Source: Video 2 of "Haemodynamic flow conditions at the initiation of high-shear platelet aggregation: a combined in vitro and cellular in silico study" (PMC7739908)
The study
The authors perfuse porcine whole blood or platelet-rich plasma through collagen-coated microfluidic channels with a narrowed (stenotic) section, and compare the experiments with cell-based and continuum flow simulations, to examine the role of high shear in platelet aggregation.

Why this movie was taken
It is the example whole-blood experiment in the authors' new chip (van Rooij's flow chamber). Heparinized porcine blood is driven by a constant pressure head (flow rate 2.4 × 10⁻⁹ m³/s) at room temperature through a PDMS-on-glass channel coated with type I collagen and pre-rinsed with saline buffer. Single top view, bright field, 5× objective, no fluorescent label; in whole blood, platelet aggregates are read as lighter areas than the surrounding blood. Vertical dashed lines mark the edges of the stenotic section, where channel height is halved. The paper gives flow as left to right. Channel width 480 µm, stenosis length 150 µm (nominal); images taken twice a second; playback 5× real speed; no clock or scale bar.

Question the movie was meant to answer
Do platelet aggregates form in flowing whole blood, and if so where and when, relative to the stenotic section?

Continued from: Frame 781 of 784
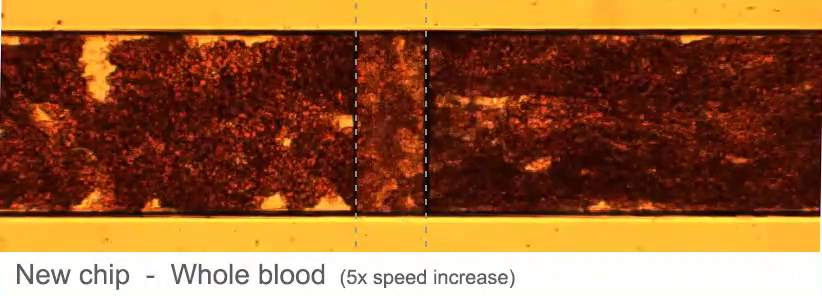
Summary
Collagen binds plasma VWF; in other work, high shear stretches it so that platelets tether through GPIb, activate, and link through αIIbβ3. Times use 0.2 s per movie frame, because each half-second image is held for about 2.5 frames. Red cells first appeared at about 3 s (frame 17), displaced most of the saline by frame 81 (16 s), and cleared the rest before frame 177 (35 s). Anchored pale patches emerged in the stenosis at about frames 205–230 (41–46 s), a lag near 40 s, within the 26–87 s reported for this chip design (PMC7596481). Platelets then evidently accumulated: patches brightened, merged and formed two grainy masses around a darker lane by frame 467 (93 s). Small tufts also persisted just past the outlet. By frame 539 (108 s) upstream flow had slowed sharply and red cells had clustered, probably because the obstruction raised resistance under constant pressure. By frame 619 (124 s) blood crept as a plug. From frame 557 to 727 (111–145 s), pale, probably plasma-rich bodies drained intermittently through the lane. Flow was slower still at frame 781 (156 s), roughly 4 µm/s upstream, but the stenosis was not sealed.

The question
Yes: aggregates very probably form in flowing whole blood, mainly inside the stenosis. Frame 177 shows none; frame 275 (55 s) shows stationary patches, mostly from mid-stenosis to outlet; frames 371 and 467 show growth and fusion that increasingly favour the outlet, with smaller deposits just downstream. No anchored aggregate was seen upstream. The pale patches there at frames 667 and 781 drifted with the blood, so they do not count as wall aggregates.

The movie answers clearly for the stenosis, but only partly elsewhere: without a label, platelet identity is inferred, and deep, opaque blood could hide thin deposits. In the paper's platelet-rich plasma movie of the same chip, with no opaque blood, attached deposits also grow in the deep channel just past the outlet. One run without a low-shear control cannot prove that shear is the cause.

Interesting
1. Aggregates favoured the outlet half, and this bias strengthened as they grew, although some deposits formed near the entrance. Activation time, carried ADP or flow at the sudden expansion could explain this. The pattern is fairly sure here, but not general: in the paper's whole-blood movie of the gradual-stenosis chip, deposits were densest near the throat entrance. Test it with labelled platelets and VWF, varied step angles and lengths, and P2Y12 blockade.

2. Aggregates dimmed while some outlet patches stayed anchored (mainly frames 451–565). Red cells may have entered a porous mass, or platelets may have been shed or contracted. Dimming is clear, though changed red-cell packing above could contribute; stagnating blood is known to change transmitted light (PMC7596481). Confocal imaging of labelled platelets, red cells and fibrin would separate these, and check whether heparin fully prevented fibrin.

3. Red cells clustered as flow failed, and pale bodies stretched into the leak. While one drained (frames 681–701), the whole upstream column moved about 40% faster, so the leak set the flow and passed red-cell-poor fluid more easily. Clustering is likely; selective plasma drainage is still tentative. Test it with flow measurement, dyed plasma, and red cells resuspended without aggregating proteins, with VWF and platelets restored.

